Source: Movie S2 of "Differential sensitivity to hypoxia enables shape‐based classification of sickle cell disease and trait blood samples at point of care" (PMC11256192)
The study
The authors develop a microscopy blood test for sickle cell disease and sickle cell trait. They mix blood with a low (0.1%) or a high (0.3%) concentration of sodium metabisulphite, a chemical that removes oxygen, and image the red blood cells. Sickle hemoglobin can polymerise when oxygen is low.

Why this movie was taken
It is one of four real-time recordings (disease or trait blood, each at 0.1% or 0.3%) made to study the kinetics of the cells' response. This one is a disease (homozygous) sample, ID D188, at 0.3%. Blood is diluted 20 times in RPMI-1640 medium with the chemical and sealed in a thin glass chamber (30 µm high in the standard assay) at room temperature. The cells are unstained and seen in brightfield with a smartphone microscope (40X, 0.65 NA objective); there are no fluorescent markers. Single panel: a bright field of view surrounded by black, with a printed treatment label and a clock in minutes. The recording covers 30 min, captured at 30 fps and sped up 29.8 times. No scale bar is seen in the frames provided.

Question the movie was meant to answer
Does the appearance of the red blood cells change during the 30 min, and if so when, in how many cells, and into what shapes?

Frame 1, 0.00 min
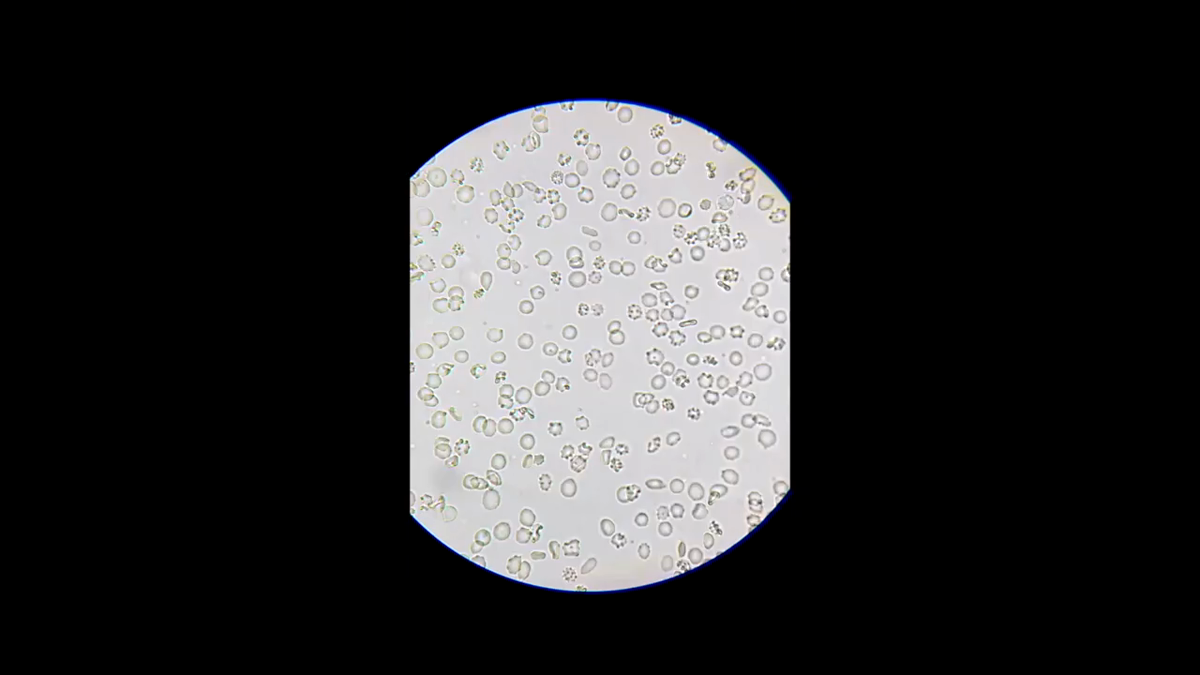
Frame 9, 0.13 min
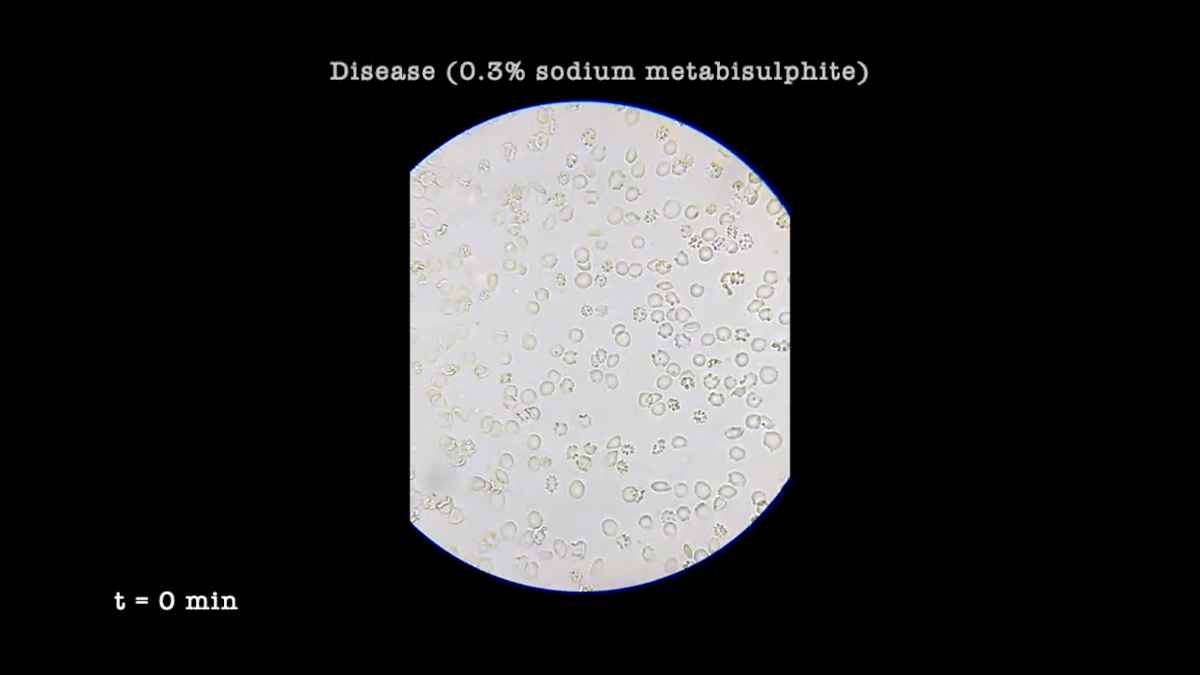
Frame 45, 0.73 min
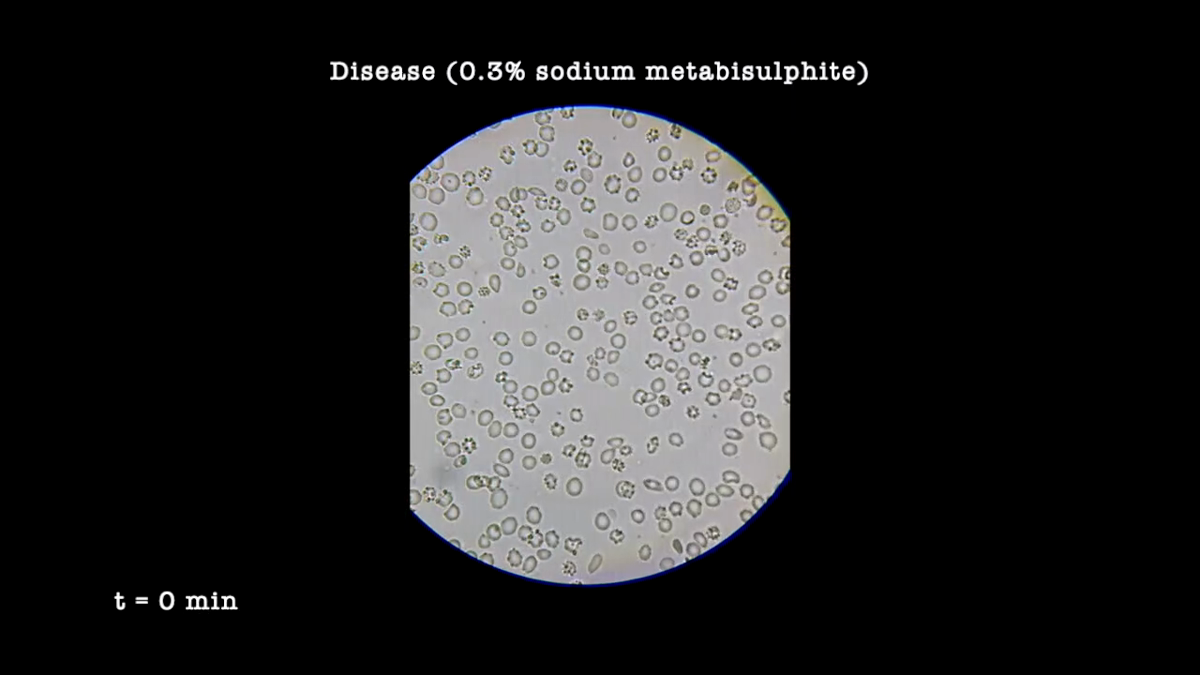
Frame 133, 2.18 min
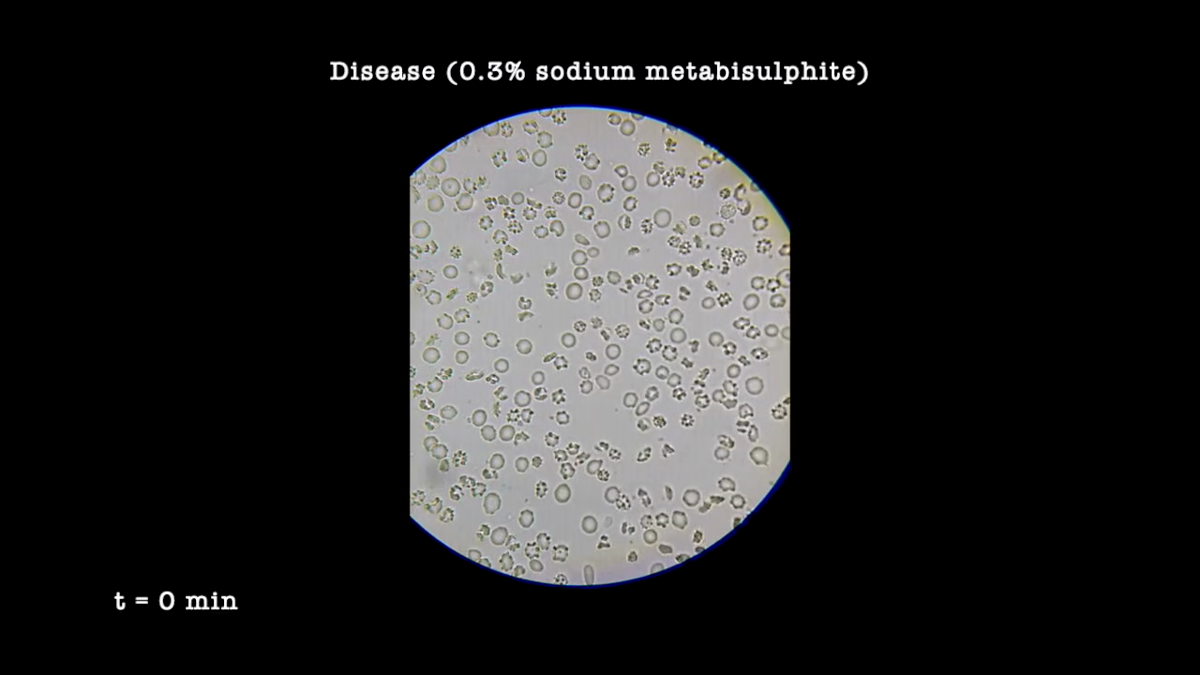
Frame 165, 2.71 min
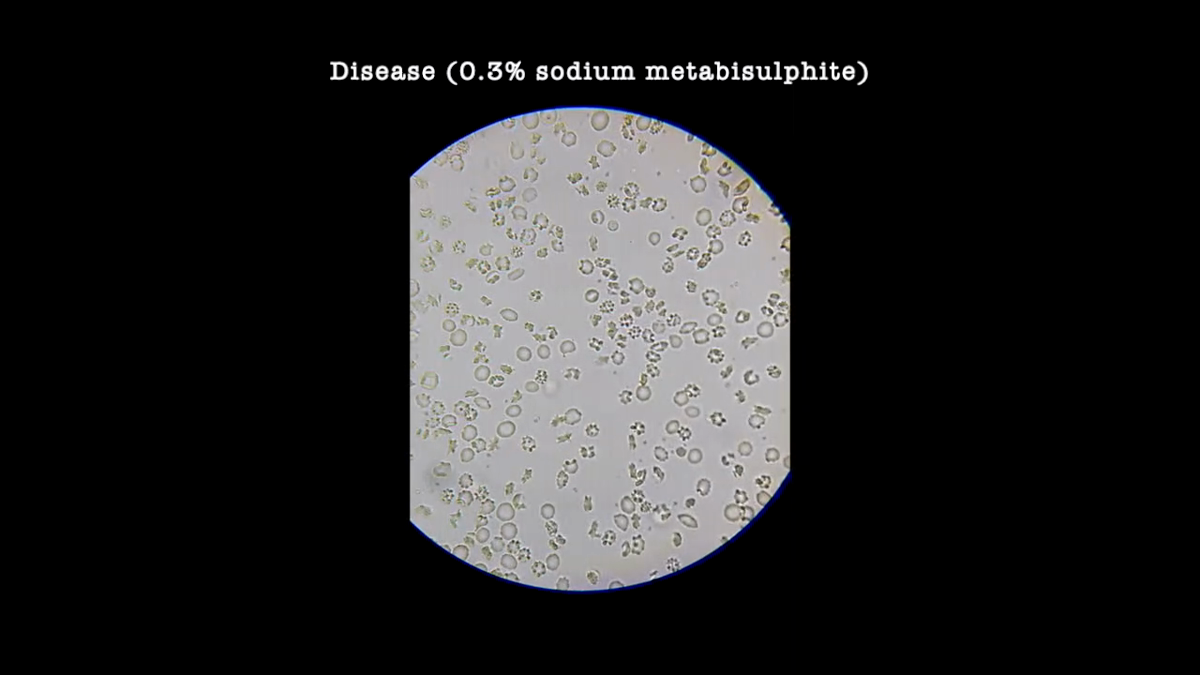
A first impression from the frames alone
Hemoglobin gathers into one or two dense masses and the rest of the cell clears before the outline folds. Seen: dark material collects in part of the disc, the remainder becomes a pale outline, and that outline then disappears into a compact or bent body, all within seconds to tens of seconds. Known: sickle polymer grows explosively after a delay. Inference: the growing gel may pull or exclude most hemoglobin from part of the cell, so an emptied membrane buckles around it. The usual picture is fibres pushing the membrane outward, so an order of clearing first and collapse second would be informative. Tilt, folding or defocus could also give dark and clear zones.

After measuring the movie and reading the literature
Hemoglobin clumps before sickling red cells collapse
In 7 of 9 measured sickling cells in one recording, the light-absorbing material had moved to one side while the round outline still kept at least 85% of its area, and the cell then shrank to a small dense body within seconds.

Sickle hemoglobin polymerises abruptly once oxygen is low enough, and the usual account is that stiff fibres push the red cell out of shape. The first reader saw another order: dark material gathers in part of the disc, the rest turns pale, and only then is the outline lost. I tracked single cells. What the dark mass is made of, and whether the membrane folds, could not be tested: that needs polarised light and a membrane dye.

The sequence is seen. Of 48 smooth discs followed in frames 77-133, ten collapsed, and nine of ten show one or two dark masses inside a pale outline. Later frames gave about seven of nine, by eye. In eight of nine measured cells the paler half held only 14-28% of the absorbance in the last intermediate frame, against 43% (5th percentile 35%) in non-collapsing cells measured the same way. In seven of nine this happened with at least 85% of the outlined area still present. The area then fell to 41-65% in seven cells.

Some measurements go against it. One cell became one-sided only when its area was down to 74%, a two-mass cell never did, and one showed no intermediate. All nine had already lost 2-13% of their area in the first intermediate frame, so the order is "before most of the collapse", not "before any". Total green absorbance was near constant in seven of ten cells; two lost about a third and did not darken.

Blending of frames fits most intermediates poorly, but is not decisive in four cells. Neighbours are stable, so it is not a focus or lighting step. A tilting disc would narrow evenly and not make two masses.

By eye, the sequence also appears in the same patient's blood at 0.1% (about 9 of 13 collapsing cells) and in about three cells of the trait movie captioned 0.3%; no collapse is seen in eight frames of low-dose trait blood. That is two blood samples, so I claim no wider group.

The best account, inferred, is that fast growing polymer gathers hemoglobin and leaves poorly filled membrane. The normal dimple is as bright as the cleared zone, so emptiness is not proven.

In what I read, the source paper uses these movies for delay time and end shapes only; supplementary Figure S2 could not be viewed. Published work gives seconds-long sickling, dark coarse texture, a stretching model and, nearest, static sickled cells with irregular hemoglobin areas. What is left as new is the live order with counts. Older specialist work was not reachable.

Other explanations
1. The disc tilts on edge. For: final bars in ids 20 and 39 are about one diameter long, and tilt also conserves total absorbance, so a check does not exclude it. Against: tilt gives an even narrowing, not a one-sided mass in a nearly full outline, nor two masses. About 0.1 as the main cause; tilt may follow.

2. The disc folds first. For: the hull is already 2-13% smaller in the first intermediate frame of all 9 cells, and id 20 is one-sided only at 74% hull, so folding and redistribution overlap. Against: 7 of 9 are one-sided with at least 85% of the hull. About 0.15.

3. Frame blending or compression persistence. For: id 20 at f109 and id 21 fit a blend; ids 19 and 46 are not decisive. Against: three cells carry different intermediates in frames 4 s apart, and other mixtures fit poorly. Under 0.05 overall.

4. Focus or lighting change. Against: neighbours are flat and events are asynchronous. Under 0.05, though defocus probably exaggerates the bright zone.

5. Hemoglobin leaks out. For: ids 16 and 20 lose green signal, id 16 also blue. Against: 7 of 10 near constant. Under 0.05 as a general cause.

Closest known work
Nearest opened: PMC11594999 (passages): static films of sickled cells with large irregular areas adherent to the membrane, interpreted as polymer. Same: uneven hemoglobin within the cell. Differs: static, no order. It cites Siow, Matthey and Bain 2017, whose title reports hemighosts and irregularly contracted cells in sickle cell disease; not opened.

PMC3832362 (passages): metabisulfite sickling video; cells change within a few seconds, some with spicules. Same chemical and speed; no order within the cell in those passages.

PMC11008125 (passages): single-cell time-lapse; shape changes with dark coarse texture, one cell under 36 s. Texture is a class label, not a sequence.

PMC5367819 (passages): model with a stretching force from the growing polymer domain. Differs: pushes the membrane and does not empty part of the cell.

PMC7562878 (abstract only): hemighosts after oxidant injury, another cause.

Left as new: the live order within one cell, one-sided density first and most of the outline loss second, with counts.

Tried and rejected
Area flagging included 3 false collapses (ids 9, 45, 29), removed by eye. A whole-field background script returned nothing and was replaced by a local ring background. Integrated absorbance cannot separate tilt from redistribution, so a half-cell share with a null was used. The blend test is not decisive in ids 19, 20 at f109, 21 and 46. Hulls for id 46 after collapse are affected by the field edge. Minimum intensity was rejected as a measure of emptiness, because the normal dimple is as bright. The half-cell test was not run in the other movies or in frames 165-233. Frames between the kept ones were not available.

